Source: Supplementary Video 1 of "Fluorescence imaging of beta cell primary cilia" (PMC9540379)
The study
A methods paper on fluorescence imaging of primary cilia, the thin hair-like organelles on the cell surface, in mouse and human pancreatic islets. It covers stained fixed tissue, live-cell labels and computer tracing of cilia in recordings.

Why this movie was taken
It is the paper's example of live recording with a genetic cilia reporter. Intact islets were isolated from Ins1-Cre SSTR3-GFP mice, in which beta cells express GFP-tagged somatostatin receptor 3, a receptor enriched in the ciliary membrane; green marks beta cell cilia. Two recordings at the islet periphery, in KRBH buffer, are placed side by side: 1 mM glucose (low) on the left, 11 mM glucose (high) on the right. Each is a maximum intensity projection of a z-stack time-lapse, so depth is flattened. Stated frame time 624.24 ms, total 412 s per condition, compressed into about 10 s of video. The clock at upper right shows elapsed seconds. Scale bar 10 µm.

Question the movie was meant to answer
Do the position and shape of beta cell cilia change over time, and does this differ between the two glucose concentrations?

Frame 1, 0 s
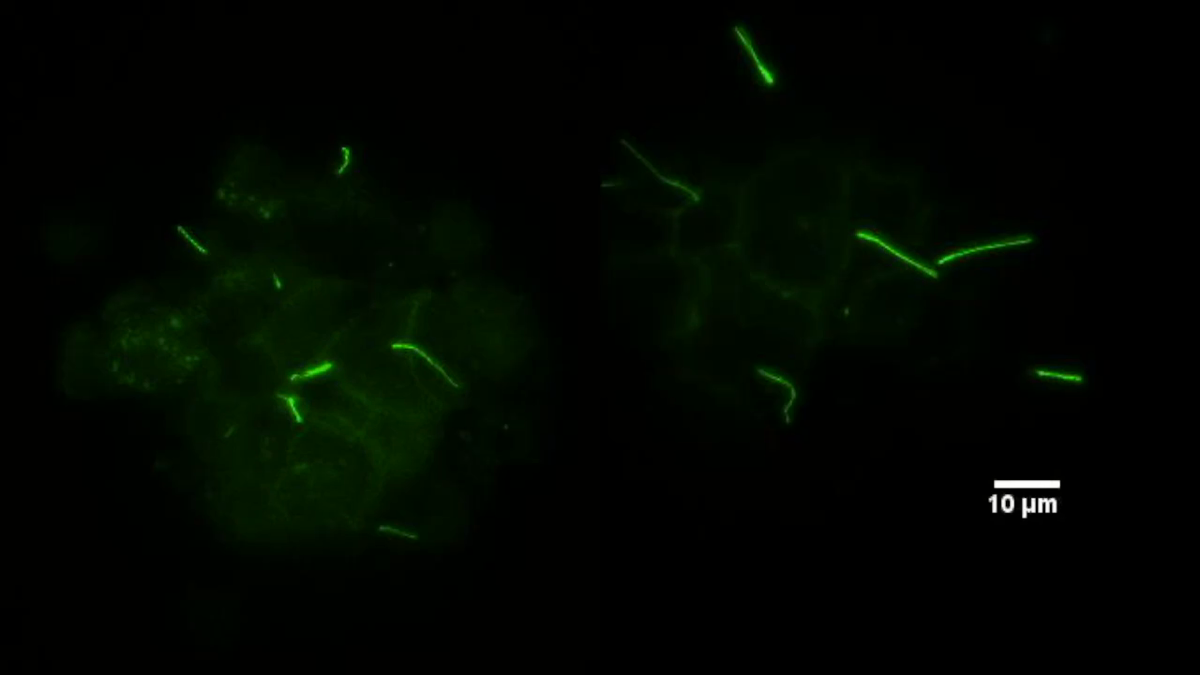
Each beta cell in an islet normally carries a single primary cilium, a microtubule axoneme sheathed in membrane and anchored by a basal body. It projects between neighbouring cells or from the islet surface and concentrates receptors such as SSTR3, a Gi-coupled somatostatin receptor. SSTR3-GFP therefore outlines the ciliary membrane, while faint signal along cell borders is probably receptor in the plasma membrane. Puncta in some low-glucose cells may be receptor in vesicles or autofluorescent granules.

Primary cilia were long considered passive antennae. Some work reports dynein and glucose-linked motility in islet cilia (reviewed in PMC9751591), but later electron and expansion microscopy found no dynein arms or other motility proteins in beta cell cilia (PMC11502866), so a motor is disputed. At 1 mM glucose beta cells should be metabolically quiet; at 11 mM, rising ATP closes KATP channels, and calcium entry drives insulin secretion. The recording asks whether cilia move or bend differently between these states.

At the start, both islets bear discrete cilia, some straight, others hooked or arched, so the shafts are flexible or already under load. Several at high glucose reach about 13–14 µm, against roughly 4 µm by electron microscopy in mouse islets (PMC11502866); the overexpressed receptor can alter cilium length (PMC3700774). Two nearly meet end to end, though flattening may create that contact and shortens tilted cilia. The low-glucose cilia mostly look shorter, but these are different islets. One frame cannot yet show motion.

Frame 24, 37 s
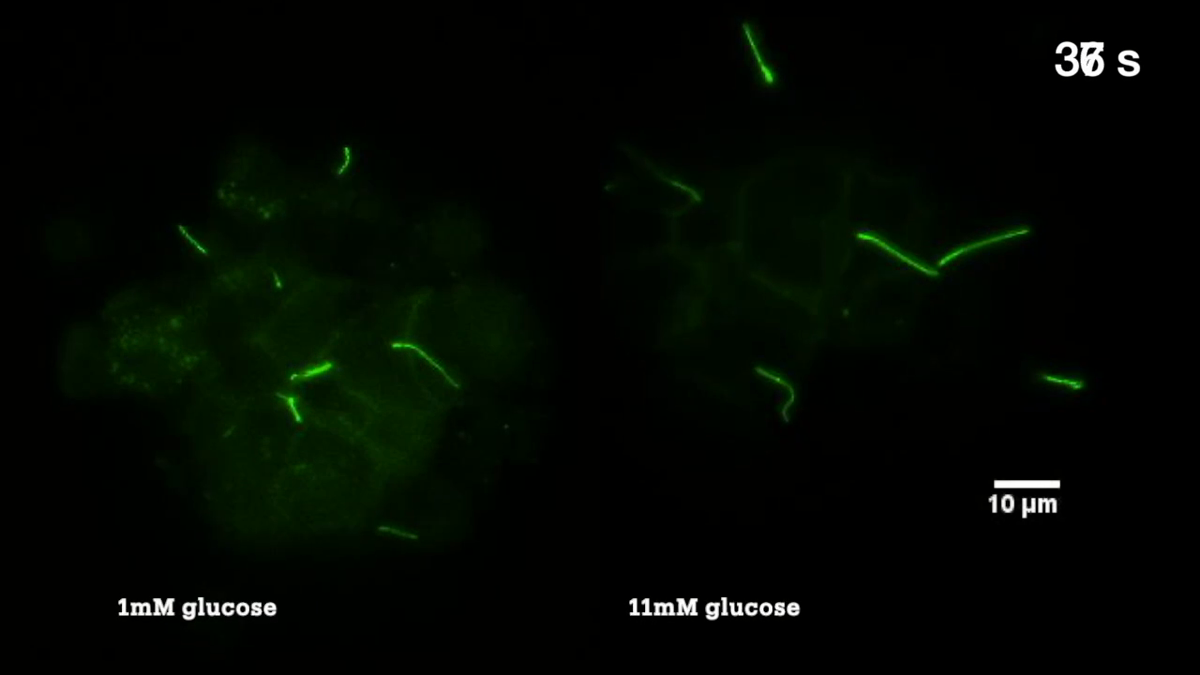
Several cilia on the high-glucose islet are swinging around one anchored end. The long cilium reaching out from the islet edge holds its inner end still while its outer end dips by about 1.5 µm until 24 s, then rises by roughly 3 µm by 37 s. The uppermost cilium also pivots, and the detached-looking short one shifts by about 1 µm. Cell borders stay put, so this is not whole-islet drift. The fixed ends are probably the basal bodies. The reversals are irregular, but each z-stack refreshes the picture only about every 7 s here and every 10 s at low glucose, so a rapid beat like that of motile cilia elsewhere could not be followed. Motors in the axoneme, actin around the basal body, buffer flow or thermal bending remain possible drivers.

One high-glucose shaft dims distally, perhaps tilting out of the imaged depth. At low glucose, cilia barely move, apart from a slight straightening at one tip. Many there lie over the islet, where neighbouring cells may restrain them, so glucose is not yet the established cause.

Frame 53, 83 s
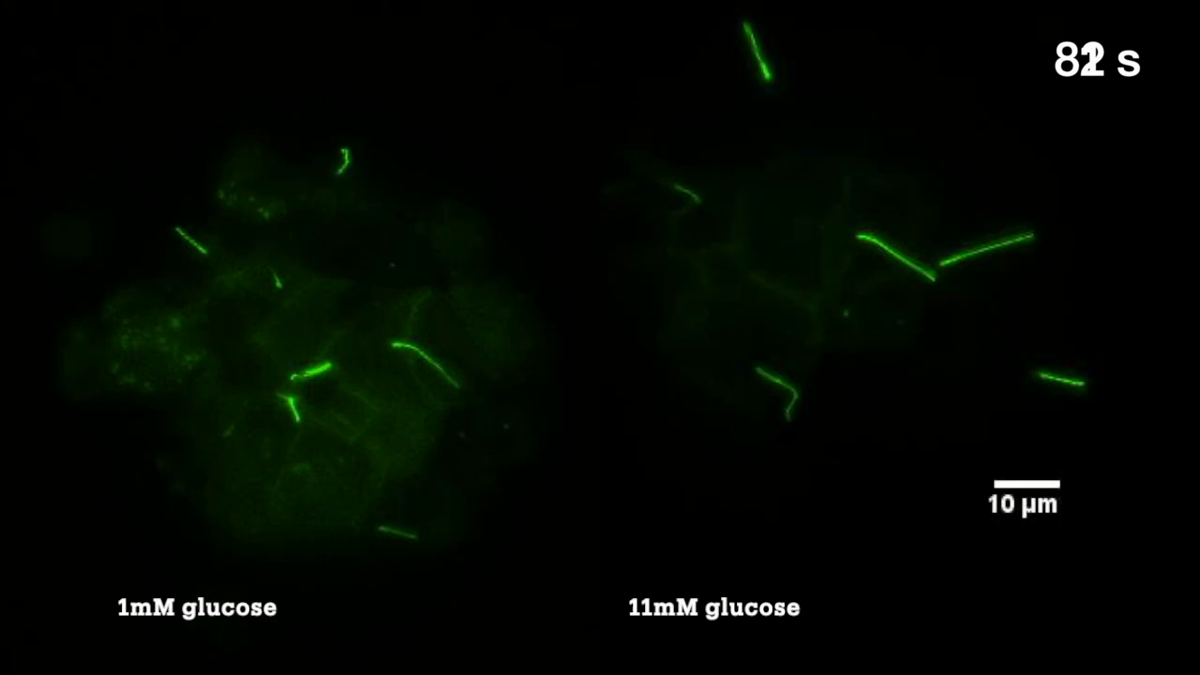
The longest high-glucose cilium keeps swinging about its fixed inner end, and the swing has no steady rhythm. Its tip rises another 2 µm by 45 s, stays up to 53 s, then falls about 2.5 µm by 83 s with a brief rebound. Its shaft also goes from arched to nearly straight, so it flexes as well as pivots. The neighbour's distal end moves about 0.6 µm by 83 s, slightly opening the gap between them, so the near-contact is probably not a firm attachment. The short cilium shows only slight curvature changes and looks about 1 µm longer than at 40 s, probably by tilting rather than growing so fast.

These cilia do not bend in unison, which argues against one uniform buffer flow. Local motor activity, forces from the cell cortex at the base, or thermal bending all remain possible.

At low glucose, the uppermost cilium's tip re-hooks and another edge cilium's tip shifts about 0.5 µm, while cilia over the islet stay still. Free space may therefore matter alongside glucose.

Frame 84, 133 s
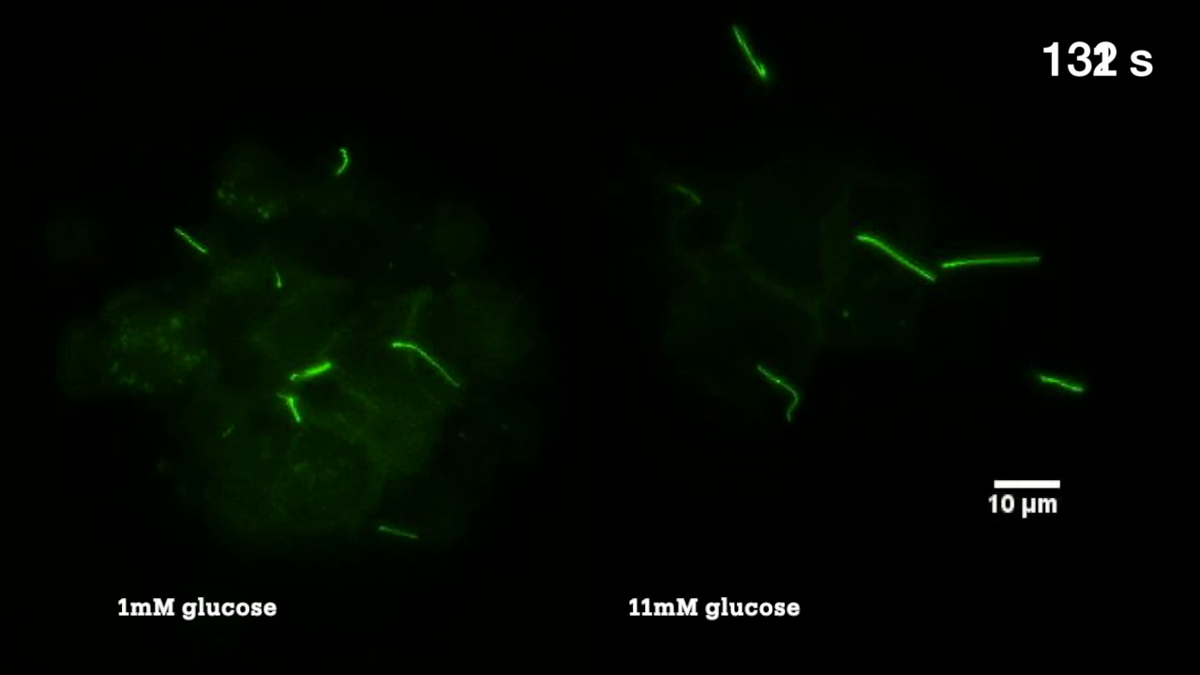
The high-glucose cilia now show a burst of movement after a quieter spell. Until 117 s the long edge cilium's tip wanders by about 1.5 µm, then it sweeps down about 4 µm by 133 s in three successive steps in the same direction, near 0.2 µm/s on average, while its base barely shifts. The shaft is arched at 91–99 s and straighter at the end, so it bends as it pivots.

Other cilia move at nearly the same time: the short one's outer end dips almost 2 µm between 109 and 125 s, then partly recovers, and the uppermost one swings about 2 µm by 133 s. This overlap weakens my earlier argument against buffer flow, since a shared gentle current could push several free shafts. Yet the short cilium starts first and reverses while the long one continues, so forces local to each cilium remain plausible.

At low glucose the hooked uppermost cilium keeps changing the shape of its tip, between curled and nearly straight. A second edge cilium moves too: near 95 s its outer end bends and swings almost 1 µm while its inner end stays fixed, then mostly returns by 133 s. Exposed cilia therefore pivot here as well, over shorter distances, while those lying on the islet hold still.

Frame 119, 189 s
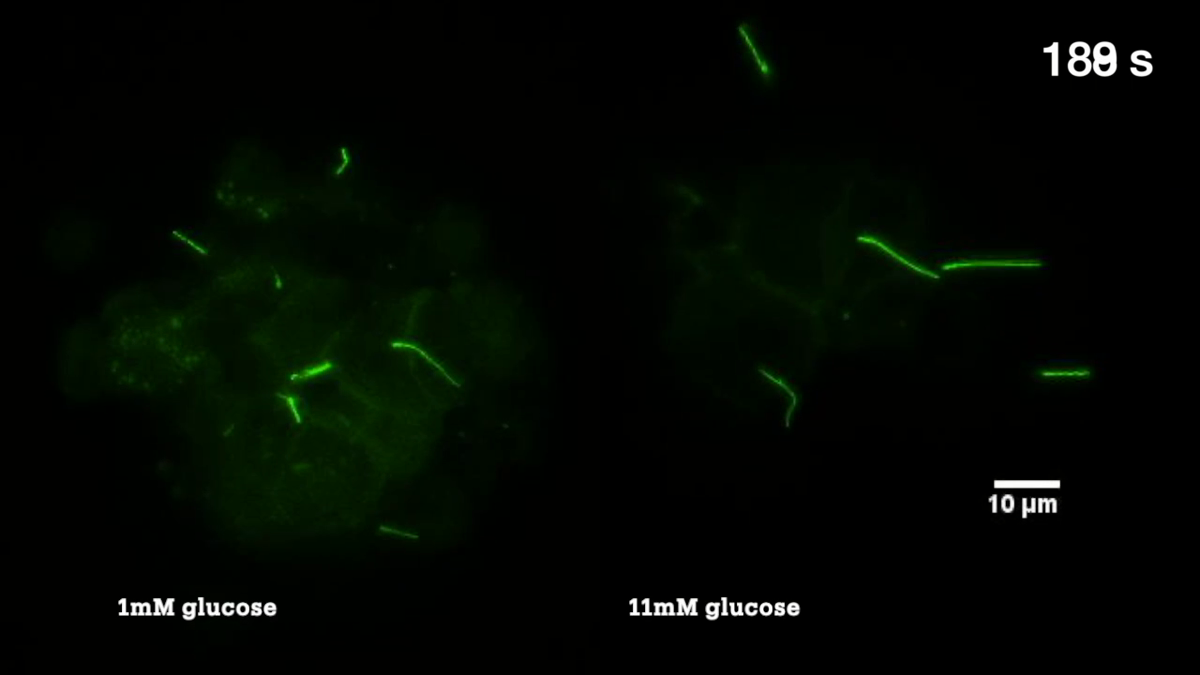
The high-glucose cilia keep moving independently, with pauses between movements. The long cilium's tip dips about 2 µm between 142 and 152 s, holds until 160 s, rises about 1.5 µm by 169 s, then changes by well under 1 µm. The short cilium's outer end rises slightly over the same 142–152 s, and by 189 s has climbed about 3 µm in steps. The uppermost cilium's outer end swings about 2 µm by 169 s and comes back about 1 µm by 189 s. The opposite movements of the long and short cilia weaken a shared buffer current again, though local eddies remain possible. Rotation about a compliant base, driven by motors, the cell cortex or thermal forces, could explain this; the movie cannot separate these.

The lower hooked cilium opens its bend slightly, so curvature changes there too. The faint cilium over the islet nearly vanishes, and the cell outlines beside it fade as well while the opposite side of the islet stays bright. That edge of the islet is probably leaving the imaged depth, so the cilium is unlikely to be resorbing.

At low glucose the uppermost cilium now bends sharply at mid-shaft with its tip straight, where earlier it was the tip that hooked, so it can flex in more than one place. The other mobile edge cilium shifts about 0.5 µm. Motion is therefore smaller here, not absent.

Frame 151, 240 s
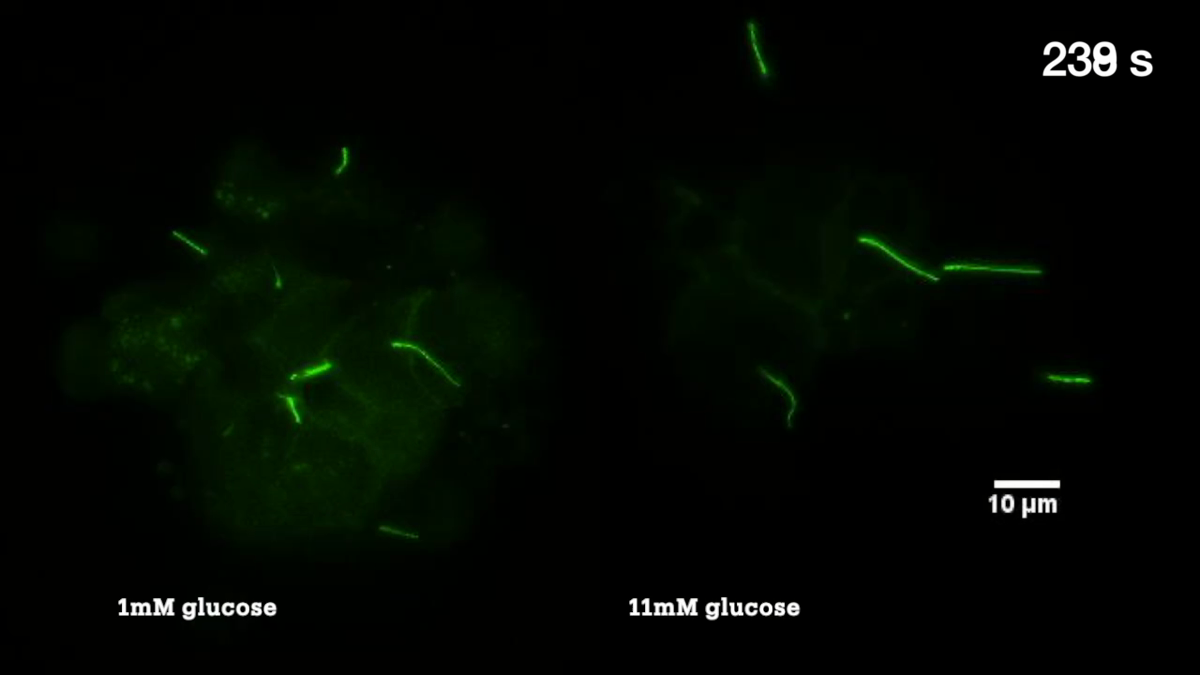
The high-glucose cilia keep pivoting on relatively steady inner ends. The long cilium barely moves until 206 s; its tip then drops about 2 µm by 222 s, stays low to 232 s and recovers roughly 1 µm by 240 s. The uppermost cilium swings its outer end by about 2 µm up to 232 s, then partly returns. Because both turn back together, a shared disturbance such as gentle flow regains some weight, though coincidence of separate motor or thermal movements is still possible. The short cilium's outer end falls and rises again by about 0.6 µm before sinking near 220 s, and the cilium looks slightly shorter with its inner end moving too, probably through tilting and a compliant attachment.

The long shaft's distal part looks doubled at 222–232 s. Each picture flattens optical sections taken over about 7 s, so the distal shaft was probably moving between sections, and it may jitter faster than these positions show.

At low glucose, the uppermost cilium relaxes into a smooth curve. The other edge cilium swings its outer end about 0.8 µm by 234 s and returns partway by 240 s around a fixed inner end. Cilia over the islet remain still.

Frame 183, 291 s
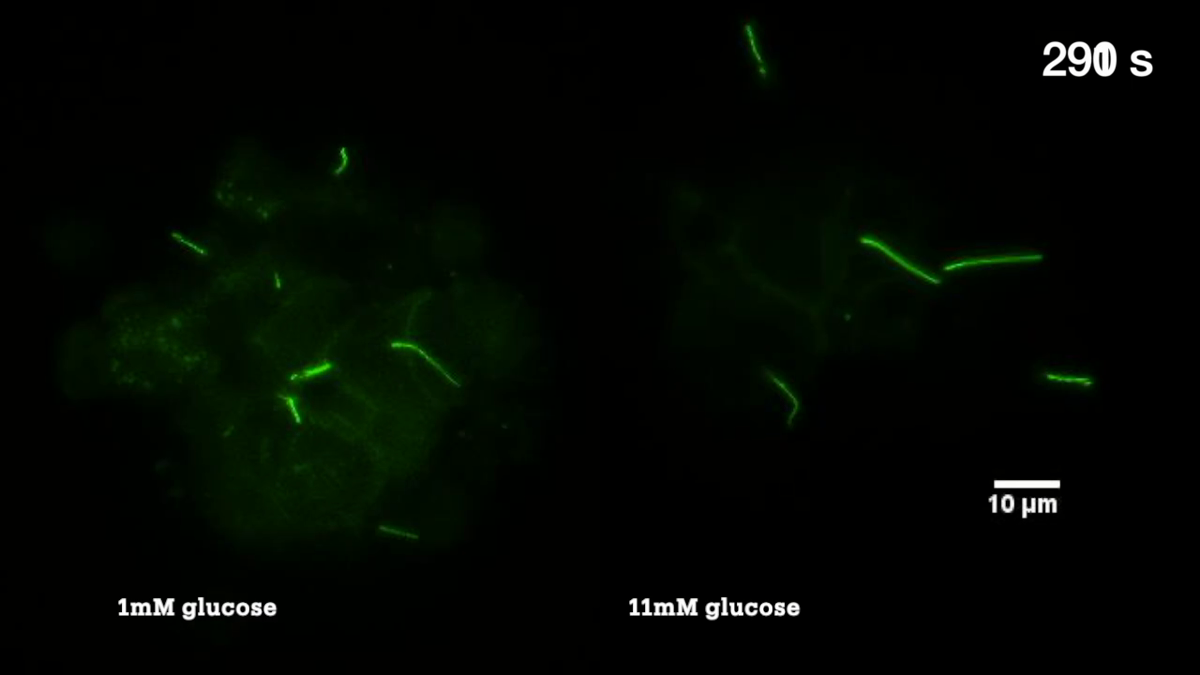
The long high-glucose cilium makes another upward swing, then pauses: its tip climbs about 2.5 µm between 240 and 265 s while its base stays nearly fixed, holds until 283 s, and sinks slightly by 291 s. The shaft goes from straight to gently arched as it rises, so bending again accompanies pivoting. The short cilium's outer end wavers by only about 0.5 µm and shows no matching rise, while the uppermost one's outer end tips back and forth by up to about 0.8 µm. The lack of a common response again disfavours one uniform current, but cannot separate motors from cortical or thermal forces. A dim gap begins to appear near the uppermost cilium's inner end, setting off a bright spot, perhaps because part of the shaft is leaving the imaged depth.

The lower hooked cilium bends more sharply and its upper arm blurs, which also fits that side of the islet sinking out of depth. A nearby punctum shifts about 0.2 µm, so part of the small displacement is islet drift.

At low glucose, the uppermost cilium bends just below its tip, and the other edge cilium's outer end swings about 0.5 µm one way and back. The cilia over the islet hold their positions.

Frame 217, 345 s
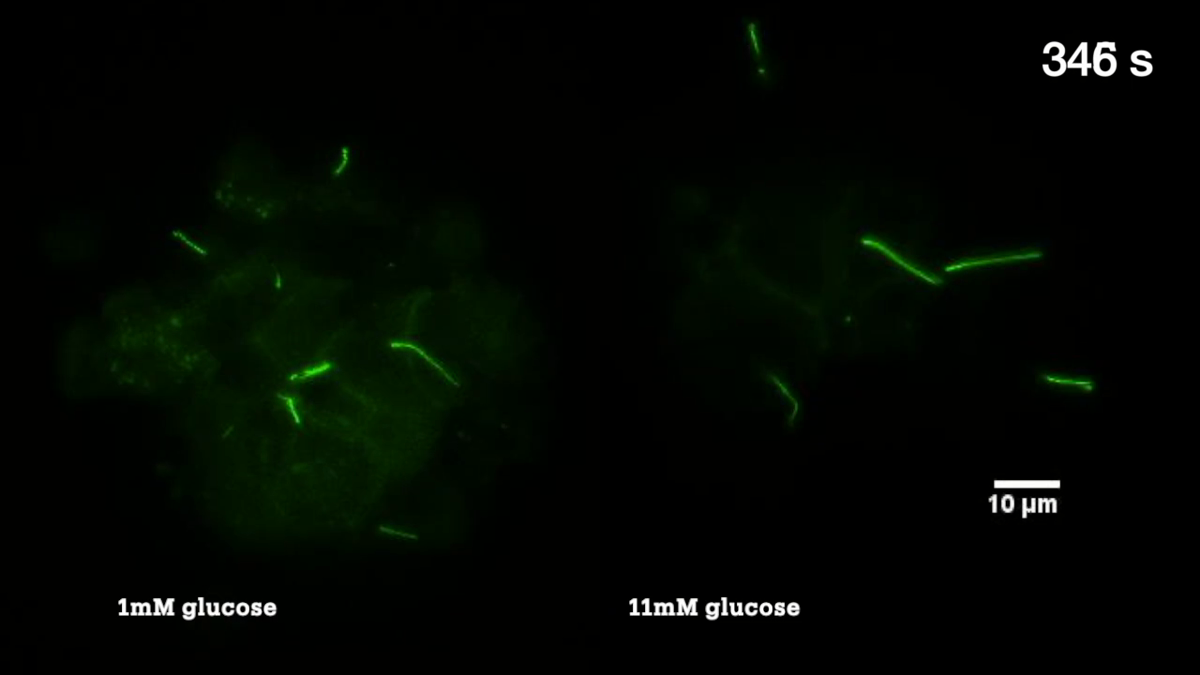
The long high-glucose cilium enters a quieter phase after one more swing. It pivots on its steady inner end, its tip rising a little over 1 µm by 308 s and dropping about 1 µm by 318 s. It then holds within roughly 0.4 µm until 343 s before lifting about 0.6 µm. That the same shaft can stay put through several z-stacks argues against a continuous large swing and fits intermittent driving, by motors or by passing disturbances in the buffer. Thermal bending alone would be expected to keep it jittering, though stacks about 7 s apart could miss small, fast motion.

The short cilium settles by about 1 µm between 300 and 328 s, mostly after the long one has stopped, so their forces are again not shared in any simple way. Some of this is islet drift, since the nearby punctum shifts about 0.3 µm. The uppermost cilium keeps tipping by about 0.8 µm at its outer end and turns slightly more upright. The dim gap near its inner end widens after about 325 s, leaving a separate bright spot: the middle of the shaft may have left the imaged depth, or receptor may have collected at one point.

At low glucose, the uppermost cilium loosens its bend once more, and a neighbouring edge cilium's tip moves by about 0.5 µm. The difference between conditions is therefore small in this interval.

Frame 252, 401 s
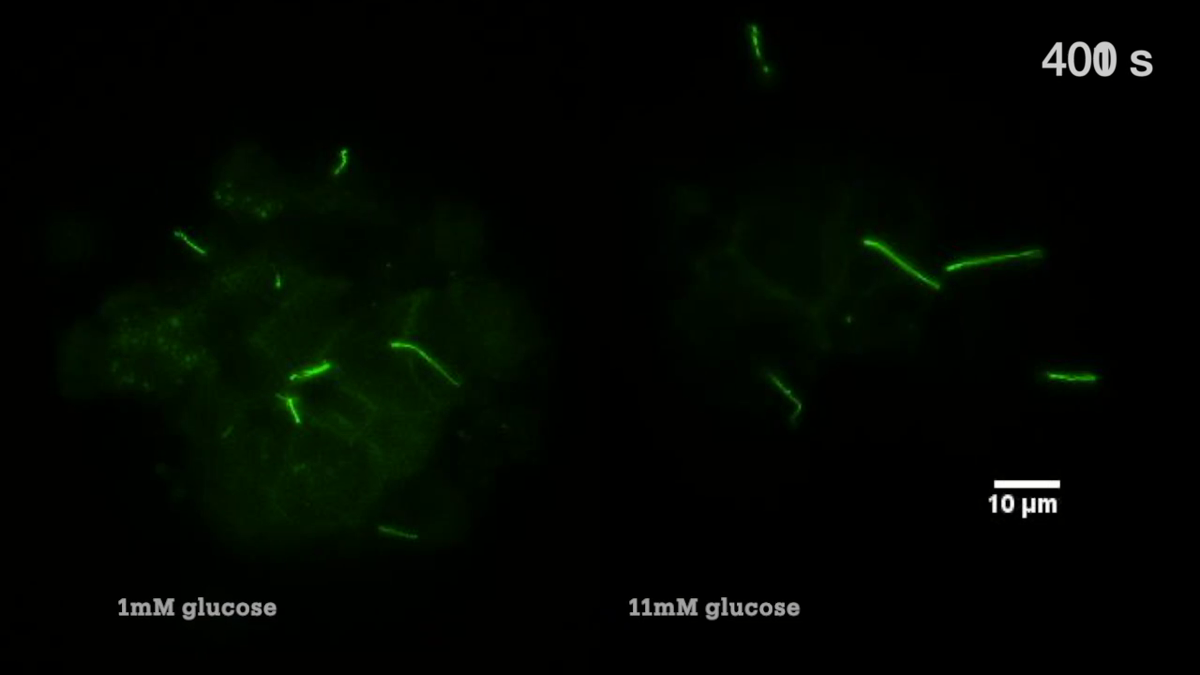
The long high-glucose cilium stays in a narrow range but is not at rest: its tip shifts up and down by 0.6–1 µm between successive stacks until about 372 s, holds within 0.2 µm to 394 s, then dips and partly recovers by 401 s. This small jitter is what thermal bending or a restless base would produce, though weak motor activity or flow could too. Both the long and the short cilium dip by about 0.5 µm near 355 s and recover by 364 s, which could be a brief shared disturbance. The short one's outer end then climbs further and ends almost level, without a matching climb in the long one. Each cilium therefore probably also responds to its own load or anchorage.

The neighbour's outer end slowly straightens and moves about 0.7 µm, while the nearby punctum stays put, so this is a shape change rather than islet drift. The lower hooked cilium bends more sharply.

At low glucose, the uppermost cilium ends bent near its tip again and the other edge cilium's outer end shifts by about 0.6 µm and partly returns; the cilia over the islet stay still. Over the recording, cilia pivot and bend irregularly, with the largest excursions at high glucose. With one islet per condition, different cilium lengths and unequal exposure to the buffer, that difference cannot yet be assigned to glucose.

